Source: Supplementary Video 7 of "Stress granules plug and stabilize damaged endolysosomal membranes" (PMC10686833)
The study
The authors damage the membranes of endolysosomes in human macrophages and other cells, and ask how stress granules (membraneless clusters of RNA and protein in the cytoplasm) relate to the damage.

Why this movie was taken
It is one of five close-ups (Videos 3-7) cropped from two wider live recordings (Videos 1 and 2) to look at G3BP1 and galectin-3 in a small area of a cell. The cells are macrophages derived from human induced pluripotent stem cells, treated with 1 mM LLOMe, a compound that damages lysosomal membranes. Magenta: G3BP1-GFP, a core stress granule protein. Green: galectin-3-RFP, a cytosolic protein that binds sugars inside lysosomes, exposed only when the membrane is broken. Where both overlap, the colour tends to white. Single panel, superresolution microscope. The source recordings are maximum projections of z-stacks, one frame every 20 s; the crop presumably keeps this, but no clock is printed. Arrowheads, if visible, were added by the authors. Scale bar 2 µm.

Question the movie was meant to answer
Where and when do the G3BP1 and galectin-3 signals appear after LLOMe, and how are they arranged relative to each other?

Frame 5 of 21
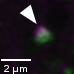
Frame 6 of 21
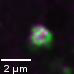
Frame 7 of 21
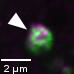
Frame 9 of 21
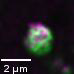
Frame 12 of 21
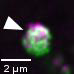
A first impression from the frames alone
The G3BP1 domain stays on the first-damaged side while galectin-3 labels the whole body. Seen: both proteins appear on one side at frame 5. Galectin-3 spreads over a body about 2 µm long by frame 9, but G3BP1 stays concentrated on the first side to frame 21, with relatively about half as much at the far pole. The earlier notes report that this survives correction for the reporter offset. Known: galectin-3 reports reachable sugars. Inference: sugar exposure alone does not recruit G3BP1. The condensate may be pinned at the original hole, at a membrane patch with different lipid or a contact site, or limited by local supply of RNA and protein. The sharp outer cap is not part of this claim. One organelle only.

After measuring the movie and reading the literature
Stress-granule protein favours the side damaged first
In this broken vesicle of a macrophage, the damage sensor starts on one side and then coats the whole vesicle, while the stress-granule protein stays about twice as strong on the first side; other vesicles start the same way, but in several large ones the difference fades, and the source paper already describes the pattern as a plug.

A vacuole in a macrophage breaks, and two proteins report on it. Galectin-3 binds sugars reachable through the broken membrane; G3BP1 builds stress granules. What held G3BP1 in place cannot be tested here: no movie opened marks the hole, the lipid or a contact site.

For this one vacuole the observation is right. Its dark shadow before rupture sits where the final body lies, and the first galectin-3 patch covers 0.90 of 3.57 µm². Galectin-3 on the far third reaches 0.88 of the near third by frame 9 and parity by frame 16. The G3BP1/galectin-3 ratio at the far side stays at 0.48-0.54 of the near side to frame 21 after registration. Yet far-side G3BP1 keeps rising, so this is a gradient.

The cameras are misaligned: G3BP1 lies about 0.26 µm up and left, which explains much of the sharp magenta cap. It does not explain the gradient, visible in the G3BP1 channel alone.

The missing test was to follow the same vesicles over time in Video 1, the parent recording. Of 33 with a clear first side, 17 had too little G3BP1 to score. In the other 16, G3BP1 leaned toward the first galectin-3 side in 16 of 16 at 4 frames and 14 of 16 at 8 and 12. Mean alignment at 4 frames was 0.81, against 0.32 uncorrected and 0.13-0.31 with wrong offsets, though a doubled correction still gave 0.77. But the contrast weakened in 11 of 16, and in 8 of 10 larger vesicles. Among the six largest, two held it (this vacuole is one), two weakened, two equalised or reversed. 'Stays' is thus true here and not general. Video 2 was inconclusive; Videos 3 and 6 agree by eye. All counted vesicles come from one cell.

The best reading is local condensation on the first-breached side followed by slower spreading. Simple slow filling is the main rival. Sugar exposure alone does not bring G3BP1: a galectin-3 ring in Video 3 has none visible, the paper counts galectin-3-only events, and translation inhibitors lower G3BP1 but not galectin-3 puncta.

The paper reports the phenomenon: a plug from which the condensate continues to grow in over 70% of events, apparently this vacuole in Fig. 1a, and a twofold polarity criterion. Fixed cells and electron microscopy fit. What remains new is a small direction count and its fading.

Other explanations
1) Slow filling: the first side has simply had longer to accumulate, and G3BP1 lags everywhere. About 30%. For: far G3BP1 rises in this vacuole; contrast weakens in 8 of 10 larger vesicles, lost or reversed in 2 of 6 of the largest. Against: in this vacuole the double ratio is flat f9-f21, although clipping blurs the late part.
2) Channel offset alone, about 5%. Real (0.26 µm). Same 16 vesicles: mean cosine at 4 frames 0.32 uncorrected, 0.81 corrected, 0.13-0.31 with wrong offsets of equal size. Against specificity: doubling the correction still gives 0.77 at 4 frames (0.48 at 12), and in the 10 larger vesicles wrong offsets still give 0.50-0.58.
3) A granule touching the vesicle before rupture, or merging bodies in the projection, 10-15%. Video 3 has a G3BP1 dot before GAL-3; the four vesicles of 1.2-1.3 µm² that hold polarity are near the size where an adjacent granule cannot be separated.
4) GAL-3 clipping: unlikely, GAL-3 far/near is 0.88 at f9 without clipping.

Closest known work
PMC10686833 (source, opened): nearest. Same recording and same plug claim; left as new are only the per-vesicle direction count, the fading of the contrast in large vesicles, and the 0.26 µm channel offset. PMC13374510 (opened, keyword passages): annexins plug plasma membrane damage and the authors draw the parallel with the source's stress granules; different membrane and proteins. PMC12871838 (opened, keyword passages): LLOMe amyloid ruptures lysosomes, GAL-3 and CHMP2A recruited; no G3BP1 polarity found by my search words. PMC11525194 (abstract only): ESCRT condensates bend endosome membranes.

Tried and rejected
Offset as sole cause: measured and not sufficient. My earlier 14 of 15 dropped two vesicles without a clear first side, one of them opposed: unfiltered it is 15 of 17; looser settings gave 21 of 23, 29 of 30, 21 of 24 and 15 of 19 at 2, 4, 8, 12 frames on changing vesicle sets, so I replaced these with the fixed set of a check. Video 2 as replicate: inconclusive. Video 8: one thin section, patchy. Template matching without time was ambiguous, solved by a check. First registration run failed on a library argument.

